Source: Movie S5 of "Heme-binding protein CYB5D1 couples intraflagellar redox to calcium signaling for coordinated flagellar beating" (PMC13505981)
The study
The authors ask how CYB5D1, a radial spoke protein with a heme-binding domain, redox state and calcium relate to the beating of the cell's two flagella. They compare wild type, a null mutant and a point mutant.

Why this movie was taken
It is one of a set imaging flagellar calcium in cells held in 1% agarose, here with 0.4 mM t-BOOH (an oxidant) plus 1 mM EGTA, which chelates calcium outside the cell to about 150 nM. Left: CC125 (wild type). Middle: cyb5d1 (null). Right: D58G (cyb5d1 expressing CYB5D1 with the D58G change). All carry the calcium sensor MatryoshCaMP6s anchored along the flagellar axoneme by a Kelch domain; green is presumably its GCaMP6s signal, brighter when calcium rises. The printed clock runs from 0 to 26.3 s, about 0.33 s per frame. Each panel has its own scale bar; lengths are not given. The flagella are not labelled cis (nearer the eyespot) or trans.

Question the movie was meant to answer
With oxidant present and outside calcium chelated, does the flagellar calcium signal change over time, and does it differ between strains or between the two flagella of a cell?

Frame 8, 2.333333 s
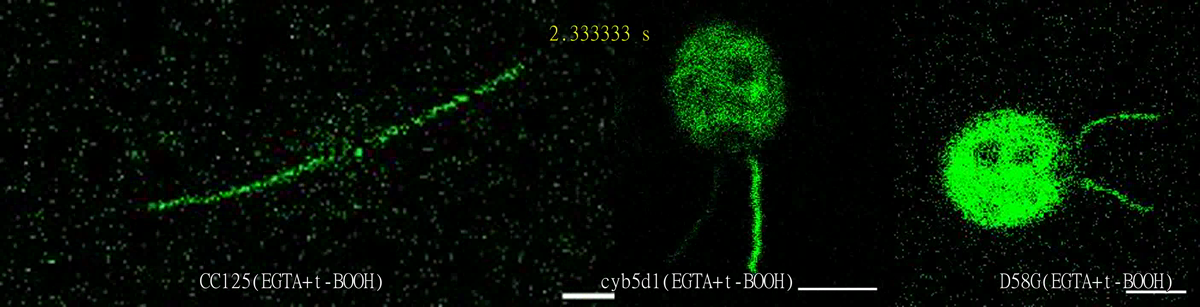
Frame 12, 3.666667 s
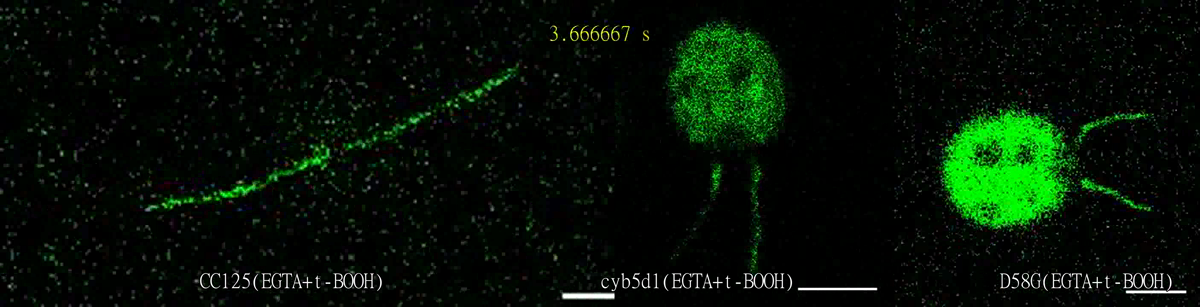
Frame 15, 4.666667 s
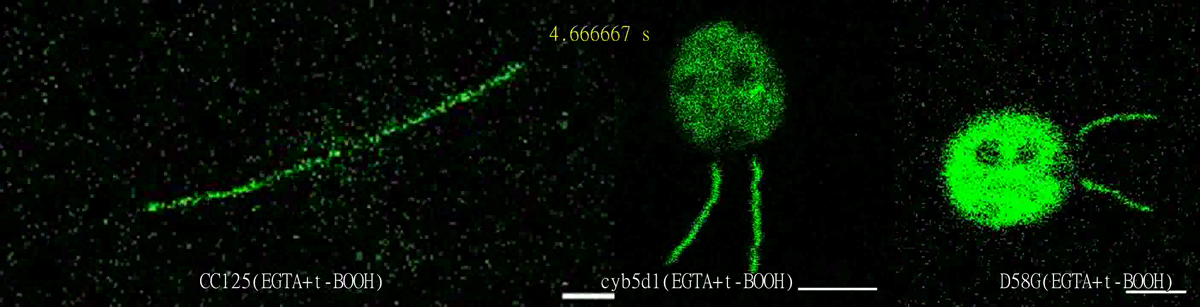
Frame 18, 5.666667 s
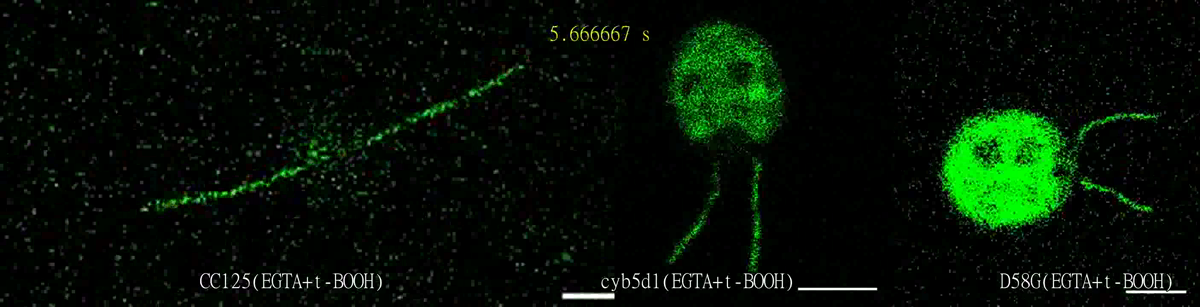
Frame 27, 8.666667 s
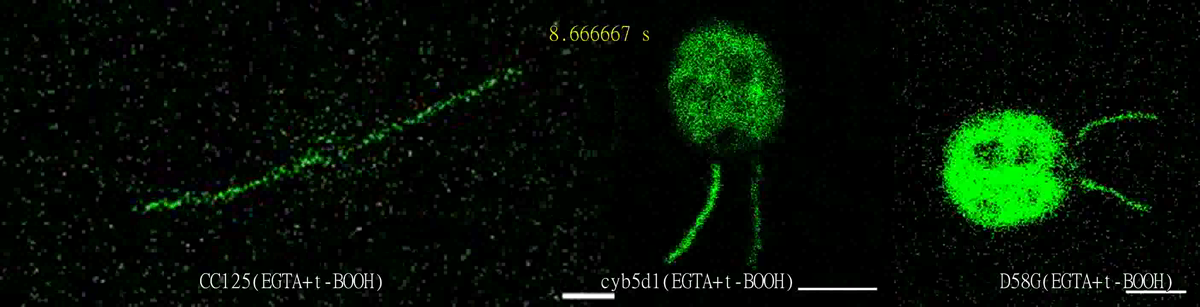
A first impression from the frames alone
Second flagellum fires like a pacemaker whose period shifts in steps rather than at random. Seen in the notes' onset times: whole-length or shaft elevations begin near frames 8, 15, 22, 29, 37, 42, 47, 52, 56, 60 and 65. The gaps are about 7, 7, 7, 8, 5, 5, 5, 4, 4 and 5 frames, then a longer pause to frame 74. Earlier notes dropped the idea of a rhythm when the gap changed from about 2.3 s to 1.7 s, but runs of near-equal gaps suggest a quasi-regular oscillator that changes period. The first flagellum's gaps range from about 1.3 to 5 s. Inference: a flagellum lacking CYB5D1 may hold a local calcium or voltage oscillator, with its period set by channel recovery, calcium removal or redox state. Established: random channel openings would give broadly scattered intervals. The 0.33 s frame step makes gaps look more equal than they are, and there are few events.

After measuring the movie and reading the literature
Regular flagellar calcium pulses, but no proven pacemaker
In one mutant alga cell, one flagellum pulses with calcium more evenly than pure chance would give, but the apparent stepwise changes in its rhythm rest on 12 intervals, do not pass a test on the whole series, and were not found again in the other recordings.

What fails comes first. The claim needs a run test on the whole series, robustness to onset scoring, and repetition. Across all 12 intervals the run test gives p=0.07-0.08; none of eight reasonable onset choices goes below 0.05; a change-point scan gives p=0.15; and none of five other movies shows a convincing stepped rhythm. The test is not blind: it found a simulated clean two-period clock 80% of the time. Dependence on voltage, redox or temperature cannot be tested here.

The pulses themselves are real. In one cyb5d1 cell the right flagellum brightens abruptly, usually along its whole length, and fades over several frames while the cell body stays steady and no middle-panel frames repeat. The reader's onsets match mine within a frame, and I add one at 78: intervals 7,7,7,8,5,5,5,4,4,5,9,4 frames.

The spacing (CV 0.29) is too even for memoryless firing. Random firing after a four-frame recovery is as regular in 29% of simulations, though a three-frame recovery is in under 3%. Evidence on the reader's side remains: cut before the nine-frame gap, the series gives p=0.004, and recovery-time models seldom make such a smooth beginning (P=0.02 or less). Both choices were made after seeing the data, and a gradual speeding-up suits those ten intervals too. Events at 56 and 60 barely enter the base and 74 begins distally, so 'whole-length' is not right for all.

In this cell all eight left onsets precede a right onset within three frames, five by exactly one frame (P=0.013 and 0 of 79 shifts). The window was chosen afterwards; a 0-1 frame window gives P=0.05; and the pattern was not convincingly repeated in four other cells. It is a lead, and its cause is untested.

The paper's Fig. S10B appears to plot this recording, labelling the right flagellum cis. Figs S9, S10, S11 and S13 were viewed; main figure images were unavailable. The paper reports frequency and oxidant synchrony; I found no interval analysis. Its time bases show the printed clock is probably slow: 0.19-0.20 s per frame against 0.333, so the quoted 2.3 s is about 1.4 s.

Nearest known work is PMC9891718, which already reports flagellar spikes more regular than Poisson; regular-looking refractory random spiking is established theory. What is left as new is the condition and an unconfirmed shortening in one flagellum. The best reading is ordinary excitable spiking with recovery.

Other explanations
1. Local oscillator in the CYB5D1-less flagellum with period changing in steps (reader's idea), about 10%. For: first ten intervals, p=0.004 with the end point chosen afterwards; CV 0.29. Against: full series p=0.07-0.08, 0 of 8 onset choices below 0.05, change-point p=0.15, 0 of 5 other movies, base not invaded at 56 and 60. The test had 80% power for a clean stepped clock but would miss a noisy one more often.
2. Gradual speeding-up (internal calcium or redox drift), about 15%. For: first ten intervals rho=-0.80, p=0.002 one-sided; troughs rise. Against: all 12 intervals rho=-0.47, p=0.066; whole-length events p=0.43; last gaps 9 then 4.
3. Driven entirely by the left flagellum or cell body, about 5%. For: lag pattern above. Against: 6 of 13 right events without a left onset in the previous 2 frames; gaps ending in a left-linked event are not shorter; body signal flat.
4. Memoryless opening, <2%: CV P about 0.0001.
5. Imaging artefact, <3%: flagella brighten separately, body steady, no frozen middle frames. A focus or shape change may contribute to the dim base after 56, but the base is bright again at 65.

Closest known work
Nearest: PMC9891718 (opened). DRC4-GCaMP in Chlamydomonas flagella; spike timing rejects Poisson, 'more regularly spaced than predicted by a Poisson distribution', elsewhere called 'bursting'. Same: non-Poisson repetitive flagellar spikes. Differs: control cells, no oxidant, no correlation between a cell's two flagella. Left as new: only the condition (cyb5d1 null, oxidant plus EGTA) and an unconfirmed shortening of intervals in one flagellum.
PMC13505981 (source, opened): plots these spikes; reports oxidant-induced synchrony without EGTA.
PMC5111745 (opened): repetitive flagellar elevations after hypo-osmotic shock, not coinciding between flagella; no rhythm analysis seen.
PMC2917103 (opened): random calcium spikes with a deterministic refractory time become fast and regular when excitation is stronger; not flagella.
PMC10754692 (abstract only): cumulative refractoriness lengthens intervals; here they shorten.
PMC3679542 (opened): passages returned concern calcium and IFT pausing, not rhythm.
PMC3555763 (abstract only): flagellar calcium imaging.

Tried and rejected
Frozen frames: none in the middle panel, side panels freeze from about 60. Saturation, body flicker: rejected. Memoryless, refractory and gamma nulls, change-point, serial permutation, trend, all onset choices, and a power check.
Similar shortening in one S6 sub-region (9,8,7,5,8,5,5,5,3) vanished with a whole-flagellum ROI.
Two-flagella coupling: strong at the chosen lags here, but S2, S3, S1 and S6 give p=0.17-1.0 in all windows except S6 left-following-right... i.e. panel order B->A lag +1, 2 of 13, p=0.044, one of 24 tests in those four cells. These use coarse ROIs and few events, so absence is weak evidence; S3 shows one flagellum following the other within 3 frames in 4 of 6 (p=0.17). Coupling as the cause of the interval change: gaps ending in left-linked events (7,8,5,4,5,9) are not shorter than the others (7,7,5,5,4,4... including the last), so rejected.
Untestable here: voltage, redox or temperature dependence of the period; faster sampling.

